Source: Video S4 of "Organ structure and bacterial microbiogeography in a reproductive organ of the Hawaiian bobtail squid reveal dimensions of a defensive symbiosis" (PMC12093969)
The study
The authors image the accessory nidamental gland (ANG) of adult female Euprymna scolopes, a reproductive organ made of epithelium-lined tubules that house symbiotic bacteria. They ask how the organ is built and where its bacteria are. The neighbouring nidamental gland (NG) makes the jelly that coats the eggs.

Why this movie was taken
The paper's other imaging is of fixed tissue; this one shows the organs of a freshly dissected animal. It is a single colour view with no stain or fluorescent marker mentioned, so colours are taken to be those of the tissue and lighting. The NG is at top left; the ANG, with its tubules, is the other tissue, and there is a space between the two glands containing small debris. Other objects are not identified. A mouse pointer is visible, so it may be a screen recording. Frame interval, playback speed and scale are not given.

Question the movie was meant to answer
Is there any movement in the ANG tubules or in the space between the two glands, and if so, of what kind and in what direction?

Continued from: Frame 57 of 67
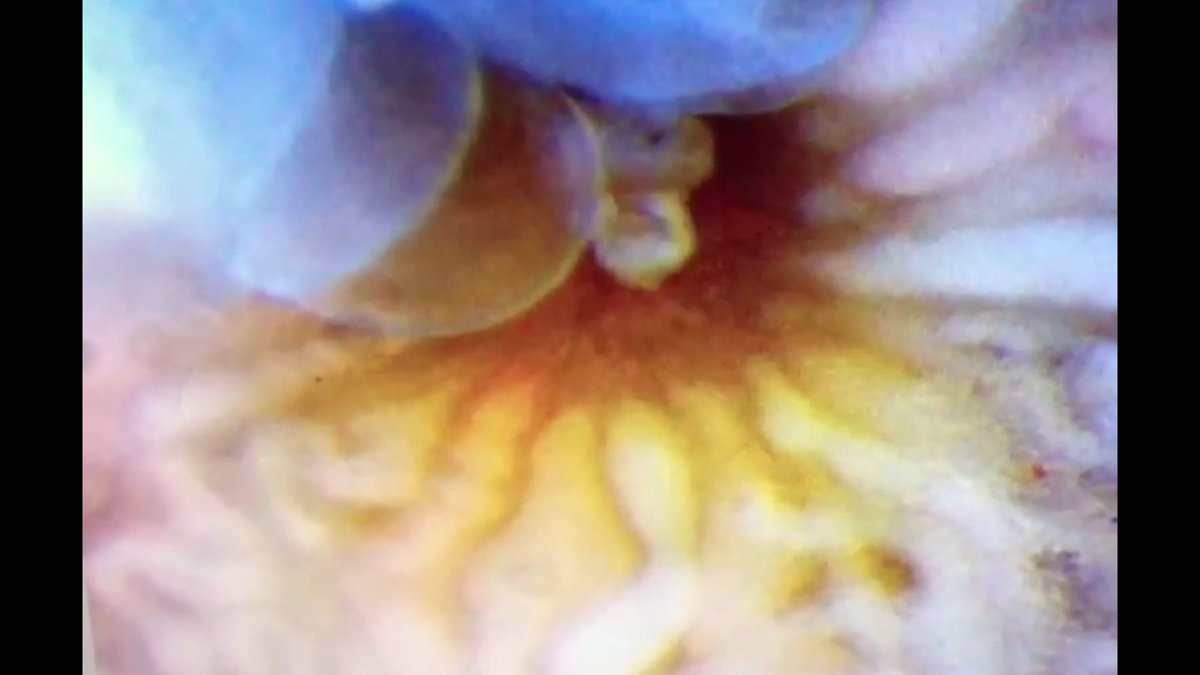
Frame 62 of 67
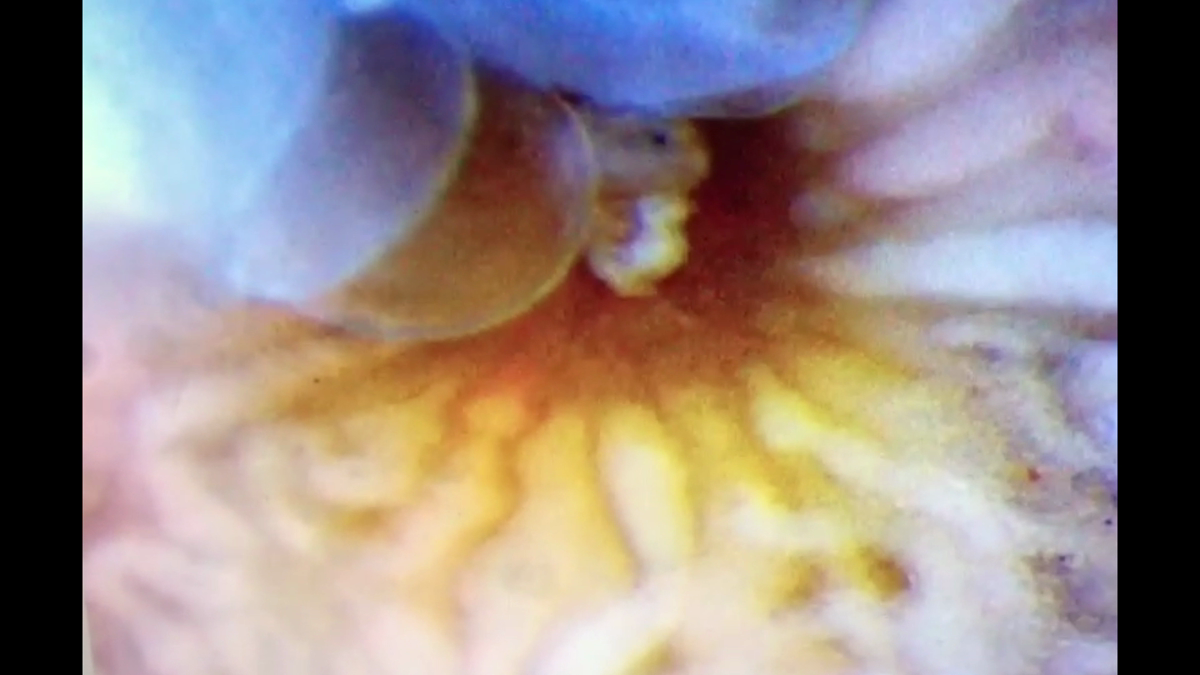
The squeeze two tubules along from the central one reaches the end near the recess, pinching off a rounded bulb there. The neck is about two-thirds of the column's former width and lies closer to the recess than the waist seen a step earlier, while the stretch behind fills out. That sequence fits peristalsis toward the gap, and a small volume may be caught or expelled at the tip, although no material emerges. The tubule between this one and the central tubule barely changes, so contraction is local and not an organ-wide wave. In the central tubule the neck disappears and pale filling forms a longer, smoother spindle, which fits relaxation or an outward-moving constriction; muscle is inferred.

The debris between the glands goes from its ring to a face thickened on the side away from the rounded body, then holds that pose. It is starting a second turn in the same order as the first, which strengthens the case for sustained rotation. Cilia-driven flow remains plausible, but nothing streams along the space.

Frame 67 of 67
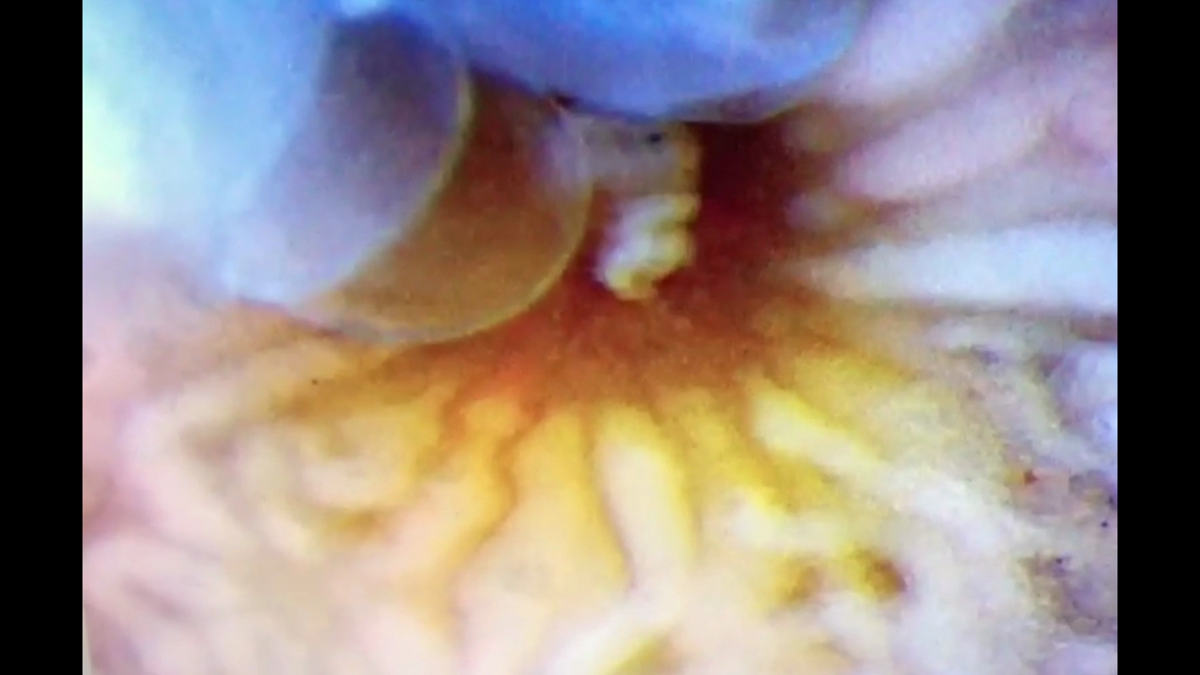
The debris between the glands reaches its first knobbly profile again, so something, probably moving fluid, is carrying it into a second turn. The thickened face closes up in one step and the new pose then holds to the end. Ring, thickened face and knobbly profile come in the opening order, and one turn takes about 56 movie frames. The translucent piece above changes with it, its dark speck back where it was at that stage of the first turn, so the two probably rotate together.

The central ANG tubule relaxes to a nearly even column that merges smoothly with the pale stretch beyond, much as it began. The tubule two along keeps its bulb and neck, with the neck slightly tighter, so the two are out of step, as expected if each contracts locally.

The movie therefore supports continuing rotation in the space and local, probably muscular squeezing of individual tubules, in several cases moving toward the recess. Cilia are a plausible driver of the turning, but they are not seen. Neither net flow between the glands nor release of symbionts is shown.

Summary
The ANG holds symbiotic bacteria in epithelium-lined tubules, which here converge on a recess facing the jelly-secreting NG. The paper's light-sheet movies show tubules ending at pores in this inter-gland space. With no time scale given, times are frame numbers.

In the space, debris turns almost in place. It passes through a series of different views and regains its opening pose near frame 56, then starts over, so one turn takes about 56 frames. A translucent piece above turns with it. Moving fluid, perhaps driven by cilia, probably drives both.

The tubules squeeze from the start. The pale tubule across the recess from the rounded body has a neck by frame 4, and its inner end has emptied by 16. The tubule beside the central one develops a waist that moves recess-ward over frames 2–12 and is lost by 36. The central one pinches off a bulb by 27, is slim beside the recess by 40–45, forms a second bulb and neck by 52 and evens out by 67. A tubule two along slims from 44 and has a bulb at its tip by 58. Muscle contracting locally and out of step would explain this.

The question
Yes, both places move.

In the tubules the motion looks peristaltic. In three tubules, and in the central one's first squeeze, the narrow place shifts toward the recess while the stretch behind refills. This fits contents being pushed toward the inter-gland space, which is also how the study's caption reads it. The central tubule's second narrowing instead relaxes or moves outward, so some backflow is possible. No contents are seen crossing into the gap, so net transport is not demonstrated.

In the space the motion is rotation, not rocking: the debris does not retrace its views. A dark speck is sharp while moving toward the rounded body and faint on its return, so the near face probably moves toward that body.

No particle streams between the glands. The picture renews only every four to five frames, hiding true speed. Cilia and muscle are inferred, and residual currents from dissection are not excluded.

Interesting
1. Neighbouring tubules deform out of step. Each may have its own muscle and pacing, so tubules holding different bacteria might empty separately. Deformation is fairly certain, muscle less so. Test with actin staining, calcium imaging, and muscle relaxants or nerve blockers on live tissue.

2. Squeezes moving recess-ward suggest a way to deliver symbionts, yet the central tubule also refills. Small pulses could mix symbionts with secretions and expel a little each time, with larger release at egg laying. Confidence is moderate for the recess-ward squeeze and low for release, because wall folding could look similar. Test by tracking labelled bacteria or beads in laying and non-laying females.

3. Debris rotates near the NG without being carried away. A trapped eddy could retain released symbionts and bring them into contact with jelly. Rotation is fairly certain, the eddy and its role speculative. Cilia make such vortices over corals (PMC7200650), but the ciliated pockets of the developing ANG belong to a juvenile stage that regresses by maturity (PMC9972975), so adult cilia must be looked for. Test with fast imaging of beads, cilia staining, and cilia-arrested or fixed tissue in the same dish.

